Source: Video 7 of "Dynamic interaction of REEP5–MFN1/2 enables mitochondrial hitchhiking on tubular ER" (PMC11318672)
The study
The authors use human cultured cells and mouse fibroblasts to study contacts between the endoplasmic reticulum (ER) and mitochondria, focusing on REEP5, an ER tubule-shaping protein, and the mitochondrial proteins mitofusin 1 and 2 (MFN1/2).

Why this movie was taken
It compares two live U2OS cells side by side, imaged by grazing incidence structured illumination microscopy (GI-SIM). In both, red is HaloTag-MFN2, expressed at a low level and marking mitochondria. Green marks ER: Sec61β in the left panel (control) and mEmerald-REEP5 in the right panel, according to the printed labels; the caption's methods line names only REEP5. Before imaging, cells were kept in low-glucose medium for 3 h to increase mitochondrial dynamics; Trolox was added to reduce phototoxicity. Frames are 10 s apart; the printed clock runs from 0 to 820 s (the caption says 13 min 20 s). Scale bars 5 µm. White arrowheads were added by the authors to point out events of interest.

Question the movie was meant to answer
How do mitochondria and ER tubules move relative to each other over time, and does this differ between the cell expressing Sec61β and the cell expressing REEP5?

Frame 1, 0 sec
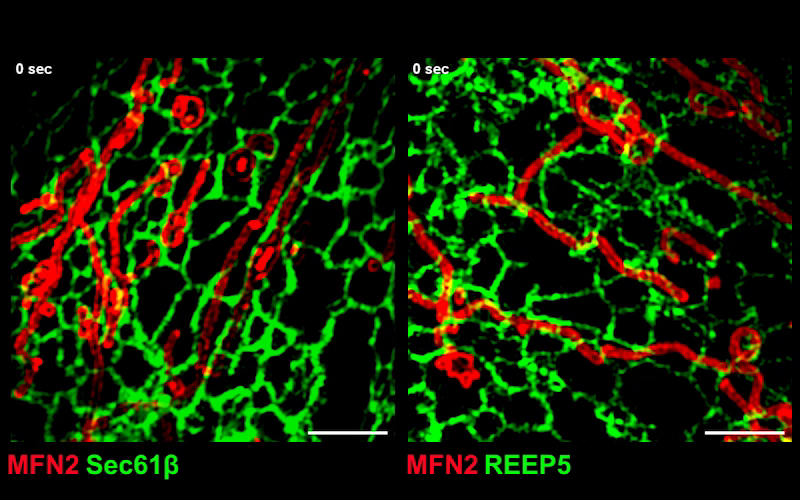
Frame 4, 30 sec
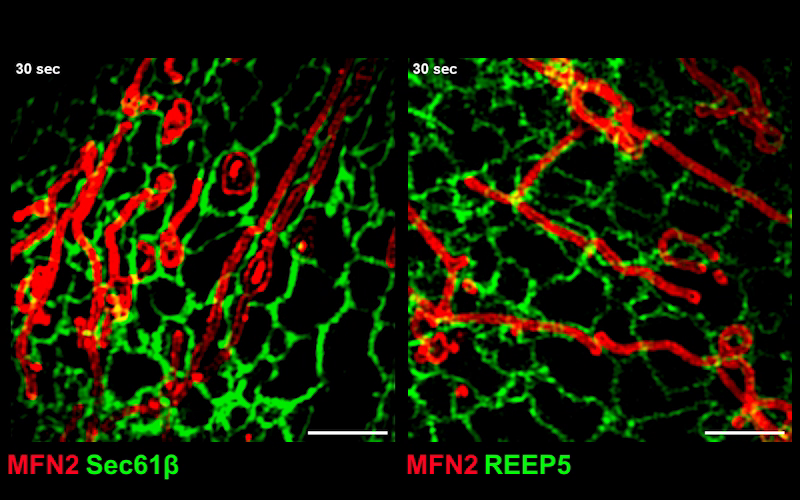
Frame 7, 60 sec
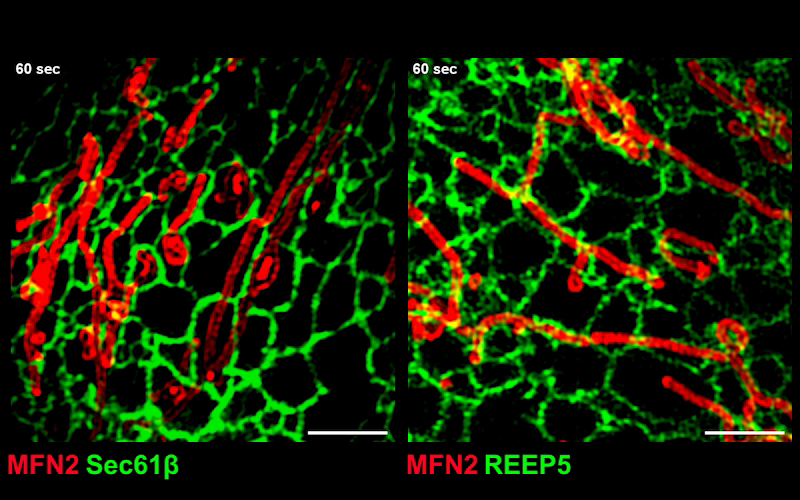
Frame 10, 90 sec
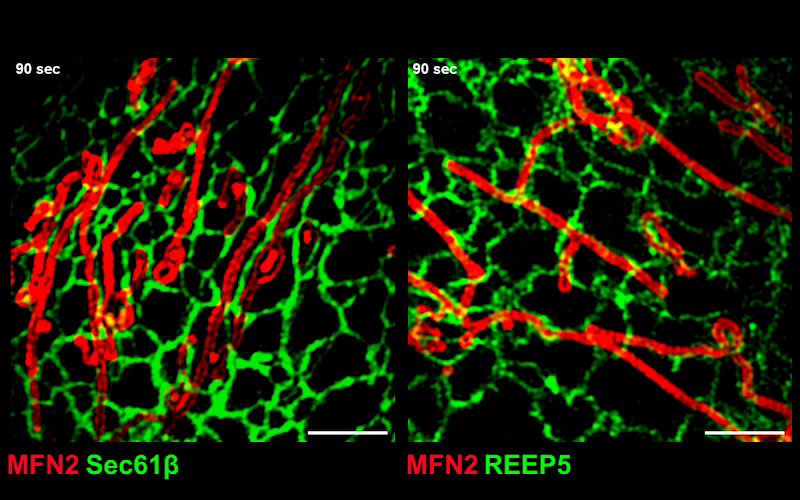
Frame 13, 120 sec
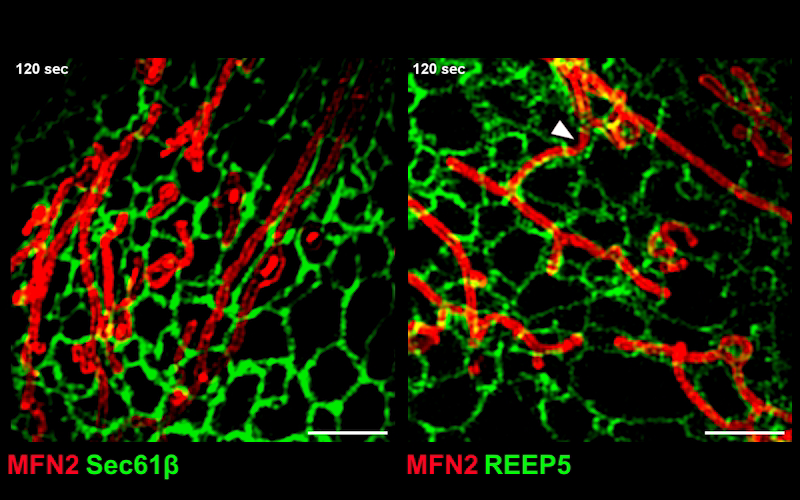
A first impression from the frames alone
MFN2-positive rings that contain a separate bright MFN2-positive core. Seen: from 0 to about 70 s an oval MFN2 outline surrounds a distinct bright rod, and by about 120 s only a smaller compact body is evident there. A second elongated outline beside the parallel mitochondria also holds an inner line for over 100 s. A tubule outlined by MFN2 should show two edges and a dark interior, not an outline around a core. Inference: these could be cup-shaped or spheroid mitochondria seen in section, a small mitochondrion enclosed by another, a folded tubule, an outer-membrane-rich compartment, or a mitochondrion being engulfed. The notes mention rings but do not explain the inner body. Reconstruction or stacked tubules remain possible.

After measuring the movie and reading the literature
Bright bodies held inside bulges of mitochondria
In one filmed human cell, two mitochondria showed a bulge around a compact, brightly labelled body, one of them through most of the 14-minute film; the source figure shows similar bodies in another cell but the passages of the paper that were searched do not mention them.

What the bright core is cannot be tested here. There is no matrix, inner-membrane or lysosome marker in this movie and only one optical plane, so enclosure in three dimensions, cause and mechanism are inference.

What is seen: a mitochondrion marked on its outer membrane should look like a tube with two edges and a dark inside. In the control cell, two of the bodies named by the first reader instead have an outline, a dark gap and a bright core.

Body B is the strong case. Its outline splits from and rejoins the edges of a tubule, so in this plane it is a bulge along a mitochondrion, not a body lying beside one. A ray test found it enclosed in 22 of 22 frames at the start, 9 of 17 in the middle and 26 of 26 at the end, 57 of 65 in all. Two spans with almost binary display were not measured, enclosure falls near frame 47, and a second bright line lies next to it late.

Body A is weaker than I first reported. It is enclosed in 6 of 6 first frames but 10 of 22 overall, as it turns from an oval into a tubule with a cored bulge. Later it passes in only 9 of 43 frames, though a cored terminal bulb is visible by eye. A third, fainter body and one two-cored bulb were also seen.

The form is not general ringing around bright objects: 16 of 428 blob detections in the left cell and 3 of 409 in the right passed the test. Early on, ER signal is almost absent from the core and gap of B, but it is present later (7-10%), and random placements are often as empty. I no longer use it as evidence for a matrix gap.

The best reading is an outer-membrane pocket or bulge of the same mitochondrion. The nearest opened paper, PMC5762872, shows such vase shapes after an uncoupler, sometimes with a lysosome inside. A lysosome is a real rival, since lysosomes enter hypoxic mitochondria (PMC10336010) and ligand-bound HaloTag survives in lysosomes. So is an overlying or folded tubule.

Figure 3A, a REEP5 cell, shows about 5-7 similar bodies by eye; the passages searched do not mention them. Figures 2, 4, S1 and S2 resolve none, nor did any of 4 other movies, of which only one had enough resolution.

What is left as new is small: a known kind of shape, filmed without uncoupler or hypoxia in one cell, with one body followed for most of the film. A z-stack with matrix and LAMP1 markers would decide.

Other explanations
1) Lysosome or autolysosome in or wrapped by a mitochondrion, bright because ligand-bound HaloTag resists lysosomal proteolysis (PMC9385206); lysosomes inside hypoxic megamitochondria are known (PMC10336010). For: bright cores, C, a free bright punctum. Against: 1.7 x 0.5 µm rod shape of B; no hypoxia. Test needed: LAMP1 with MFN2 at SIM resolution; V5 and Fig. 2D are confocal and do not resolve it. ~22%.
2) Second small mitochondrion, or a folded/overlying tubule. For: single plane, B's second line from ~frame 75, B's drop at frames 44-47 and later ER overlap, real loops elsewhere. Against: the core shows no dark interior, and B's core stays enclosed in 57 of 65 frames. Test needed: z-stack, matrix dye. ~20%.
3) Multilamellar outer-membrane compartment (MDC-like). For: core rich in an outer-membrane protein, low glucose. Against: papers found not opened and, as recalled, largely in yeast. ~8%.
4) Reconstruction or display artefact (negatives discarded, TV denoising; saturated display). Against: rim changes shape and sends out tails; most bright blobs lack it, 19 of 837; same form in Fig. 3A. ~5% for A and B, ~25% for C's halo.
5) Mitophagosome with cargo. Against: outline continuous with a tubule. ~3%.

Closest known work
Nearest: PMC5762872 (opened, passages). Same: ring appearance from outer-membrane invagination, ER in the lumen of 14.6% of vase-shaped mitochondria, occasionally a lysosome. Differs: CCCP, no MFN2-bright core. PMC10336010 (opened, passages). Same: body within an outer-membrane outline, live and FIB-SEM. Differs: hypoxia, large spheres, lysosome marker. PMC4247758 (opened, passages): spheroids with a lumen, needing MFN1 or MFN2, after CCCP; no core film. PMC9385206 (opened, passages): ligand-bound HaloTag persists in lysosomes. PMC13278180 and PMC7616637 (search openings only, not opened): outer-membrane multilamellar compartments; inner-membrane vesicles without outer membrane. Left as new: only that such a form is filmed in moving mitochondria without added uncoupler or hypoxia, for two bodies in one cell.

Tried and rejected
B lying merely beside the mitochondria: rejected in the plane, it is continuous with one. Generic SIM ringing: 19 of 837 blob detections enclosed. Lasting ER exclusion as evidence for a matrix gap: dropped, it fails in later frames. Measured long persistence of A: tested and not supported, only by eye. 'Not particular to the Sec61β cell': kept only because of Fig. 3A; in this movie the right cell gave 3 of 409 against 16 of 428, one cell each, so no comparison is possible. Lysosome identity from V5 and Fig. 2D: not decisive.

